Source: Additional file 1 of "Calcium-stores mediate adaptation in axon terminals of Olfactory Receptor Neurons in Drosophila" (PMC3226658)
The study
The authors use bioluminescence imaging in living adult Drosophila to follow calcium in the axon terminals of olfactory receptor neurons (ORNs) during odours of different duration and repetition, and test which pathways shape the signal.

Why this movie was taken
It is the basic recording from a control female (Or83b,GA/CS; no drug or RNAi). Or83b-GAL4 drives GFP-aequorin, which emits light when calcium rises, in most ORNs; the camera views the antennal lobes through a window in the head. Spearmint, citronella and octanol are given in that order, each as five 5 s applications 5 min apart; the opening frames carry the label "Spearmint, 5 sec". Single panel, pseudocolour, 0-6 photons per pixel; isolated dots may be background photons. Each frame sums 20 s of light, shifted 7 s from the previous one; the caption gives 25 frames/s, 175 times real speed. The file may contain repeated frames. No clock or scale bar is visible in the frames supplied.

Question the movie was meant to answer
Where and when is light emitted in the antennal lobes during repeated applications of each odour, and how do applications and odours compare?

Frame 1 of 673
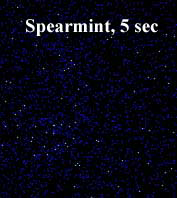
The olfactory receptor neurons (ORNs) being filmed have cell bodies in the antennae and maxillary palps, and send axons to the paired antennal lobes, where ORNs sharing a receptor converge on the same glomeruli. Or83b is the co-receptor that most of them need to detect odours. From other work, odour binding depolarises the ORN, spikes travel to the terminals, and voltage-gated channels admit the calcium that drives transmitter release onto projection neurons and local interneurons. Some of those interneurons release GABA, and ORN terminals carry GABA receptors that cut their response short [PMC4994068].

GFP-aequorin emits a photon when calcium binds it, and each reacted molecule is spent until recharged with coelenterazine. Emission rises steeply with calcium, so resting terminals should be nearly dark. Five brief spearmint applications will test which terminals respond and whether repetition weakens or strengthens them, through adaptation, inhibition or, possibly, aequorin consumption.

For now the terminals appear to be at rest: the 20 s sum holds only scattered single photons, with no glomeruli standing out. One side already holds two to three times as many photons as an equal area well away from the lobes, more than chance would readily give, so weak resting emission from one lobe is likely. The spearmint label names the stimulus series; no response to it is visible yet.

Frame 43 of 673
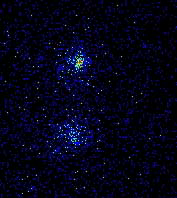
Spearmint-sensitive ORN terminals have taken up calcium in both antennal lobes, and the signal is now subsiding. From near-darkness, two separate patches of aequorin light appeared and within about 28 s both dense cores reached the top of the display scale, each in a sparser surround. The dense cores probably mark glomeruli whose receptors bind spearmint best, with scattered light or weaker responders around them.

A two-sided response is expected, as most fly ORNs project to both lobes; one mapped glomerulus receives 51 ipsilateral and 56 contralateral ORNs [PMC6234030]. The two lobes emit nearly the same total light at the peak, but one core is more concentrated and stays brighter during the decline. That difference may reflect optical access, depth or aequorin loading rather than unequal odour input.

The peak and current sums are about 56 s apart and share no photons, so the remaining light means calcium outlasts the 5 s odour. Lingering odour, slow clearance or release from internal stores could sustain it. The faint scatter noted earlier lies in the lobe with the weaker core, making resting emission there more plausible.

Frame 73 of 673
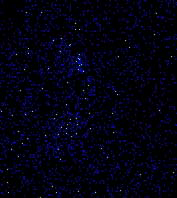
The spearmint-activated terminals are returning towards rest, with calcium falling in both antennal lobes and no second response yet. The decline slows as it goes: the sparse surround thins first, while the compact core of the stronger lobe still emits at roughly two fifths of its earlier strength about 105 s after the previous frame and then keeps fading gradually. By now only a few clustered photons mark that core, and the weaker lobe has faded to a diffuse scatter. Both lobes still emit somewhat more than before the odour.

The persistent core fits the terminals with the largest calcium load taking longest to recover, probably through pumps, exchangers and reuptake into stores. A tail of minutes after a 5 s odour cannot come from the 20 s summing; lingering odour or slow store release could maintain it. Because aequorin emission depends steeply on calcium, near-darkness may still hide slightly raised calcium. Spent aequorin could also contribute to the fall, which the next application will help test.

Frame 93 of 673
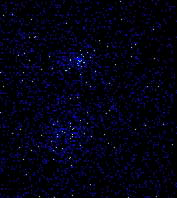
Spearmint-sensitive ORN terminals in both antennal lobes have responded again, and calcium is now almost back to rest. Within about 28 s both lobes went from near-darkness to dense emission, peaking about 294 s after the first response and fitting a second application. The same cores are recruited, but the peak light from the lobes is only about a third of the first, and just a few photons-rich points in one core reach the top of the scale. Receptor adaptation, GABAergic inhibition of calcium entry, or aequorin spent in the first response could each cause this drop.

Recovery has two phases: light falls steeply within 28 s, then fades over roughly 90 s to a few clustered photons in one lobe and diffuse scatter in the other. The fast phase probably reflects calcium entry ending and rapid clearance; the tail could be slow store release or lingering odour. This tail is weaker than the first at matching times, in keeping with a smaller calcium load. The renewed response shows that the darkness between odours was not aequorin exhaustion.

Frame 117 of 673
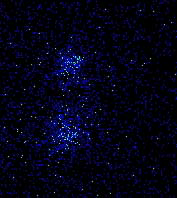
Spearmint-sensitive ORN terminals in both antennal lobes are taking up calcium a third time. Both lobes went from faint scatter to clear emission within about 14 s, some 294 s after the previous onset, fitting the third application. In the previously stronger lobe, the brightest photons reappear where the residual core had been, suggesting the same terminals are recruited again.

Neither core reaches the top of the scale, and the formerly weaker lobe now matches the other. Repetition may be reducing entry more in the strongest terminals, through receptor adaptation, GABAergic inhibition or some aequorin consumption. However, a 20 s sum that caught only the start of the response would also look dim, so a smaller third peak cannot yet be claimed.

For most of the interval before this rise, both lobes kept emitting faintly, several times more densely than areas away from them. That plateau sits above the level seen before the first odour, so calcium recovery is either incomplete between applications or leaves the terminals at a slightly raised resting level.

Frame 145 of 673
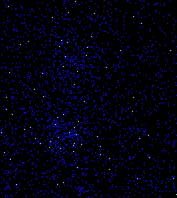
Spearmint-sensitive ORN terminals have completed their third calcium response and are nearly back at rest. The previous frame caught only the start: emission peaked about 14 s later, stayed level for another 14 s, then fell. With 20 s sums, this plateau is what a burst lasting some tens of seconds would give, so calcium again outlasts the 5 s odour, but there is no sign that it kept climbing. Lingering odour or store release could prolong it, and GABAergic inhibition did not stop it.

Neither core approaches the top of the scale this time, and peak light is about 70% of the second response and little more than a fifth of the first. The loss therefore continues but is slowing, as expected of adaptation or inhibition settling to a new level; aequorin use may contribute. The two lobes respond almost equally.

Light then falls steeply within 28 s and fades over the next 100-130 s. Clustered emission now persists in both lobes during the tail, suggesting slow recovery is a property of the terminals on both sides. The last sparse scatter lies mainly in the formerly weaker lobe, where faint resting emission was suspected.

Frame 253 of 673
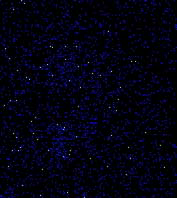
Spearmint-sensitive ORN terminals have made their fourth and fifth calcium responses and fallen back close to rest. Each lit both antennal lobes again in the same places, about 294 s and then 308 s after the response before, as the five-minute schedule predicts. Their peaks are close to that of the third response, all about a fifth of the first. The strong early loss has thus settled to a stable level, which fits adaptation or inhibition reaching steady state better than aequorin steadily running out.

After the fifth peak, light falls within 28 s and a faint tail remains in both lobes for another minute or so. Slow clearance or store release could sustain this late calcium.

The recording then changes to the citronella series and is frozen under its label, so neither the elapsed time nor the final spearmint recovery can be read across it. Afterwards only sparse scatter remains, slightly denser in the formerly weaker lobe. This recurrence favours faint resting emission, perhaps from spontaneous ORN activity, although incomplete recovery is possible. No citronella response is visible yet.

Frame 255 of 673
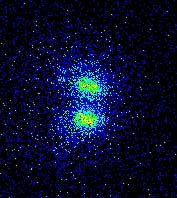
Citronella-sensitive ORN terminals have taken up calcium in both antennal lobes, their first visible response to this odour. Emission rises from sparse scatter to two dense cores within about 14 s, if no frames are repeated. Because these 20 s sums overlap, essentially all the added light belongs to that short interval, which fits an odour-driven burst of spikes opening voltage-gated channels at the terminals.

The lobes respond almost equally, each with a compact core and a sparser surround. One core shows two brighter foci side by side, perhaps neighbouring glomeruli with different receptors, although photon noise or merged light could mimic this. The surround probably mixes weaker terminals with light scattered by tissue.

Such strong emission after the spearmint series shows that ample usable aequorin remains. It does not rule out odour-specific adaptation, because citronella may recruit partly different ORNs. Neither core reaches the top of the scale, but calcium may still be rising, so the odours' peaks cannot yet be compared.

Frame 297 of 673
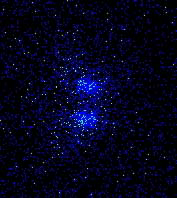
Citronella-sensitive ORN terminals have completed one calcium response and are starting a second. After the onset seen earlier, both antennal lobes reached the top of the scale and peaked within about 14-28 s. The light stayed above half its peak for about 50 s, against about 32 s for the first spearmint response, so strong calcium persisted well beyond the 5 s odour; lingering citronella or store release could sustain it. Both cores saturate, as both did with the first spearmint application, so peak calcium cannot be ranked between the two odours, but the citronella response lasted longer.

Emission falls steeply over the next 50 s or so, leaving clustered photons that fade over about 150 s, again suggesting slow final recovery. The two foci noted earlier merge into one core at the peak, but only because the scale is clipped there, so whether they are separate glomeruli stays open.

The new paired patches appear about 294 s after the earlier onset, matching a second application. The same regions are recruited, still dimly, probably because the sum catches only the beginning of calcium entry, so adaptation cannot yet be judged.

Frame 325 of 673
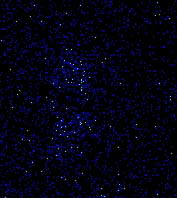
Citronella-sensitive ORN terminals have completed their second calcium response, and both antennal lobes are almost back at rest. The peak came about 28 s after the dim onset, so the weak signal noted earlier was only the start of calcium entry. The lobes still match, but neither saturates and the two together emit less than half the peak light of the first citronella response. Repetition has clearly weakened it, through receptor adaptation, GABAergic inhibition or local aequorin use.

At the peak, weaker patches also light up lateral to each core, roughly mirrored across the midline. They have lost much less than the cores, so they now stand out. That symmetry favours additional glomeruli with less sensitive or fewer responding ORNs over scattered light alone, and the uneven loss suggests that the decline is concentrated in the most strongly driven terminals.

Emission collapses within 28 s, then thins over about 130 s. The cores lose most of their lead, and the last photons spread into the lateral regions, so the brightest terminals are not clearly the slowest to recover here, contrary to my earlier suggestion. The lateral remnant could be slow clearance, store release or spontaneous activity.

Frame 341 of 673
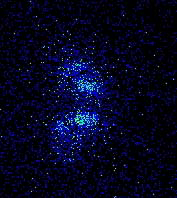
Citronella-sensitive ORN terminals are responding a third time, with calcium raised in both antennal lobes. Emission goes from sparse scatter to dense cores within 35 s, if no frames are repeated, and about 308 s after the previous dim onset, as expected for the next application.

The lateral terminals noted earlier are active again. In each lobe a weaker patch lies apart from the core, with a dimmer gap between them, which strengthens the case for separate glomeruli over scattered light. These probably house ORNs with other receptors that bind citronella less strongly. The two sides are not perfect mirror images, perhaps because of viewing angle or photon noise.

One core is now somewhat brighter and neither saturates, but this sum may miss the peak, so adaptation cannot be judged. Before the rise, faint lobe scatter held fairly steady for about 77 s, suggesting that the earlier lateral remnant was partly resting activity or very slow clearance.

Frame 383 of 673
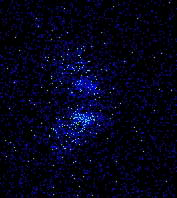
Citronella-sensitive ORN terminals have finished their third calcium response and begun a fourth. The third peaked about 14 s after the previous frame, without saturating: both cores gave only about two thirds of their second-response light, whereas the lateral patches gave almost the same as before. The continuing loss therefore sits in the strongest terminals, as expected if adaptation, feedback inhibition or aequorin use grows with activity.

Both antennal lobes then light up again within about 14 s, and about 294 s after the previous rising signal, matching the next application. The two cores and weaker lateral patches return in the same places, supporting repeated recruitment of the same glomeruli. The same core leads as in the third response. That could be a real side difference, but few photons and unchanged optics or loading could also explain it. This sum may catch only the start of calcium entry, so it does not yet show the size of the fourth response.

After the third response, light collapses within 49 s, then fades over almost 200 s. A small core cluster lingers mainly in the lobe that had been less bright, so the size of the response alone does not seem to set the tail. Local differences in clearance or store release are possible, though so few photons make this tentative.

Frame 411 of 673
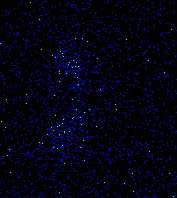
Citronella-sensitive ORN terminals have gone through their fourth calcium response and are near rest. The previous frame had indeed caught only the start: both cores peaked about 14 s after it, at roughly three quarters of their third-response light, with the same core still leading. In the next 14 s the cores dimmed while the lateral patches held or brightened, so the lateral terminals peak slightly later or hold calcium longer. GABAergic inhibition or adaptation may trim the core first. The lateral patches again gave about as much light as in the earlier responses.

The side lead fades as the core falls, so fixed optics or loading cannot fully explain it, though few photons set the difference.

Light then collapses within 28 s and reaches sparse scatter about 70 s later. The whole field dims briefly and recovers soon afterwards, so the slightly denser lateral scatter that follows is not good evidence of renewed calcium. It is roughly 100 s before the fifth application is due.

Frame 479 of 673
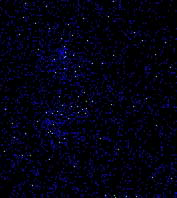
Citronella-sensitive ORN terminals have made their fifth and last response and are near rest in both antennal lobes, with no clear octanol response yet. The fifth peak came about 308 s after the fourth, lighting the same medial cores and lateral patches in both lobes. It was close to the fourth in size, and under a quarter of the first, so the decline has nearly levelled off. Its core and lateral patches are now less unequal than in the first response, because the cores have lost most.

About 80 s after that peak, both lobes still emit faintly from the cores and the lateral patches, a tail consistent with the slow final clearance or store release seen before. Calcium high enough to drive aequorin after ten applications again argues against exhaustion of the probe.

The recording then changes to the octanol series and is frozen under its label, so the end of the citronella tail cannot be followed. What remains is sparse light in both lobes, recalling the between-odour scatter noted earlier. Its recurrence on both sides weakens my earlier idea that resting emission belongs mainly to one lobe. Spontaneous ORN firing, incomplete recovery or the first trace of octanol remain possible.

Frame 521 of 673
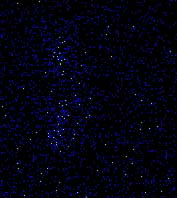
Octanol-sensitive ORN terminals have made their first visible calcium response, and both antennal lobes are back near rest. Within about 28 s emission goes from faint scatter to two strong patches, and both reach the top of the scale. The two lobes emit nearly equal total light, but it is packed into a compact core in one and spread over an elongated patch in the other; as the response falls, only the compact core still saturates. Octanol may recruit a different mix of glomeruli from citronella, while the side difference could also reflect viewing angle or depth. Saturating light after ten applications of other odours shows that usable aequorin remains, though peaks cannot be ranked between odours.

Within another 50-70 s the core has collapsed to a few photons, suggesting rapid clearance once entry stops. Faint emission then persists for almost 200 s without steady decline in both lobes, about four times denser than in areas outside them. Its small clumps shift no more than photon counting would produce. It resembles the scatter before octanol, favouring a resting level of calcium or spontaneous firing over a tail of the response, although very slow clearance remains possible. No second octanol response is visible yet.

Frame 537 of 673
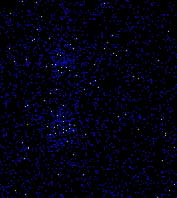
Octanol-sensitive ORN terminals have made a second calcium response and are again near rest in both antennal lobes. Within about 28 s emission rises from faint scatter to the pattern seen with the first octanol application: a compact core in one lobe and an elongated patch in the other. The lobes again emit similar totals, so the recurring asymmetry is in how concentrated the light is; depth, viewing angle or different glomeruli could explain it. The compact core still reaches the top of the scale, but over a much smaller area, and both lobes give only about half their first light. Repetition has therefore weakened this response as well, through adaptation, inhibition or local aequorin use.

About 35 s after the peak, in a sum sharing no photons with it, the compact core still emits clearly while the other lobe is thin. A small cluster marks that core for another 21 s, then fades to sparse scatter. This core-centred tail suggests slow clearance or store release.

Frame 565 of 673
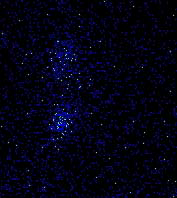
Octanol-sensitive ORN terminals are taking up calcium a third time. Emission in both antennal lobes rises from faint scatter within about 14 s, and a little under five minutes after the second peak, as expected for the next application. One lobe again has a compact core and the other a more spread, elongated patch, so this asymmetry has now held through three responses, while the total light stays nearly equal on the two sides. The patch is less clearly brightest medially than before, though few photons define it. Neither lobe saturates, but calcium may still be rising, so adaptation cannot be judged.

Before this rise, the terminals in both lobes emitted faintly for about 160 s without a steady decline, well above the level outside the lobes. The clumps varied no more than expected from counting so few photons, so they do not show bursts of activity. A steady resting calcium level, ongoing spontaneous firing or slow store release could all give this light. Octanol vapour lingering in the chamber or antenna could also keep a few receptors active.

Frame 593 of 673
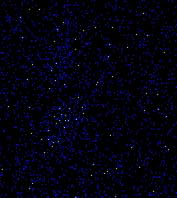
Octanol-sensitive ORN terminals have completed their third calcium response and are again near rest in both antennal lobes. Emission peaked about 28 s after the dim onset, so the weak signal noted earlier was the start of calcium entry. The compact core comes close to the top of the scale, and the lobes together emit only slightly less than in the second response, still well under half of the first. Most of the loss therefore came between the first and second applications. Adaptation or inhibition reaching a new level would do this; aequorin spent in the large first response may add to it. The asymmetry persists, and the other lobe's patch is now broad and fairly even, weakening my suggestion that its medial end responds most.

Emission collapses within 28 s, probably as channels close and calcium is cleared. A faint remainder then changes little for roughly 100 s, still several times denser in both lobes than outside them. This level matches that before the response, so it is probably resting emission as much as a tail; slow clearance or store release may add to it.

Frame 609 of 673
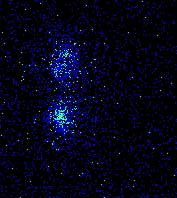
Octanol-sensitive ORN terminals are taking up calcium a fourth time in both antennal lobes. Emission climbs from faint scatter to dense patches within about 14 s, and about 308 s after the third rising signal, as expected for the next application. The compact core is again the most concentrated light, although the two lobes emit equally in total. This difference in pattern has now held through four responses, which favours a stable cause such as viewing angle, depth or the set of glomeruli in view. The other lobe's broad patch has its clearest focus toward the lateral end this time, further weakening the idea that its medial terminals respond most. The core falls short of saturation, but this sum may precede or miss the peak, so adaptation cannot be judged.

Before the rise, both lobes kept their low, roughly constant emission. Its ups and downs are no larger than chance with so few photons, so they reveal no bursts of activity.

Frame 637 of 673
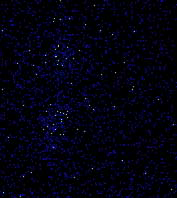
Octanol-sensitive ORN terminals have completed their fourth calcium response and fallen close to rest in both antennal lobes. The response peaked about 14 s after the previous frame and was already falling another 14 s later, so the earlier sum had caught its rise. At the peak, the compact core gives about two thirds of its third-response light and does not saturate, and the two lobes emit equal totals, so repetition has weakened the response further. The other lobe's lateral focus has dissolved into more even emission, so it was probably photon noise.

Emission then collapses within 28 s, as expected if calcium entry stops and clearance dominates. A few photons appear between the lobes during the response, as they did with earlier octanol applications and roughly in proportion to lobe brightness, so light scattered from the lobes explains them best; axons crossing the midline are possible. Over the last 100 s or so, faint emission persists in both lobes, slightly denser around the compact core, with only chance fluctuation. This again looks like a resting level more than a tail. The fifth application is still roughly 100 s away.

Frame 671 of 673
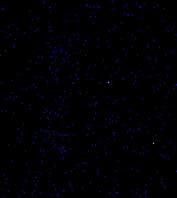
Octanol-sensitive ORN terminals have made their fifth and last expected calcium response, with its onset about 294 s after the fourth. Within about 28 s both antennal lobes went from faint scatter to dense emission, with a compact core in one and a broad patch in the other for a fifth time, and equal total light. This supports repeated recruitment of the same terminals and a stable cause for the asymmetry.

The compact core peaks at about four fifths of its fourth-response light and less than a quarter of its first, without saturating, while the lobes as a whole lose only about a tenth from the fourth. The decline is therefore real but slowing. Adaptation, GABAergic inhibition or aequorin use could contribute. Emission collapses within another 42 s, probably as entry stops and calcium is cleared, while faint clusters remain in both lobes for at least 35 s more, consistent with slow clearance or store release.

The final near-darkness is not evidence that terminals became silent: background photons vanish too, so the recording or display is probably ending, and complete recovery cannot be judged.

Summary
Odours excite ORNs, whose spikes are known to open calcium channels at their antennal-lobe terminals; GFP-aequorin reports that calcium as light. All fifteen applications evoked it in both lobes: spearmint peaks near frames 35, 77, 119, 161 and 205; citronella near 257, 301, 343, 385 and 429; octanol near 483, 525, 569, 611 and 653. Intervals of 42-44 frames, or about 300 s, match the applications and support 7 s per frame. Images frozen under the labels, with cuts around them, hide the time between series.

Calcium rose within about 28 s and fell steeply. Light stayed above half its peak for 30-40 s, or about 50 s in the first citronella response, then often left a tail of one to two minutes or more. In every series the first response was much the strongest and saturated both lobes. Taking it as 100, peak light from the lobes then ran about 31, 22, 19 and 22 for spearmint, 45, 31, 25 and 23 for citronella, and 46, 42, 30 and 27 for octanol; clipping makes these falls, if anything, too small. The final near-darkness is a fade-out that darkens the background too.

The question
The movie answers this largely. Where and when are clear: each application is followed by light in both lobes, and each odour has its own pattern. Spearmint lights one dense core in each lobe; citronella lights paired medial cores with weaker lateral patches (frame 341); octanol lights a compact core in one lobe and a broader patch in the other, with nearly equal totals.

Repetition weakens all three odours, mostly between the first and second applications, then levels off. The loss is concentrated where the response is strongest: citronella's cores fell to about a fifth, while its lateral patches kept most of their light. Adaptation, GABAergic inhibition and local aequorin use would all do this. The levelling off, and the full-sized first response to each new odour, argue against general exhaustion of the probe. Clipping and unmeasured odour doses prevent ranking the odours.

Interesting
1. Calcium outlasts the 5 s odour. In ORN axons followed with GCaMP, most glomeruli returned to baseline within the 20 s recording [PMC5960692], so the tail here is long. Store release or slow clearance could sustain it; lingering odour could too. I am confident of the tail, not its cause. Measuring odour at the antenna and blocking ryanodine or IP3 receptors in ORNs would separate these.

2. Octanol's pattern differs between lobes in all five responses: compact in one, spread in the other, but about equal in total. That argues against a simple difference in loading or odour input, and favours viewing angle, depth or different glomeruli in view. Confidence is high that it recurs, low in its cause. More flies and single-antenna stimulation would test it.

3. Both lobes emit faintly between odours, about four to five times more densely than areas outside them, and more than before the first odour. The light is real, but its flickering is no more than photon counting predicts, so it shows no bursts. Resting calcium, spontaneous ORN firing or incomplete recovery could produce it. Long odour-free recordings, compared with silenced ORNs, would separate these.

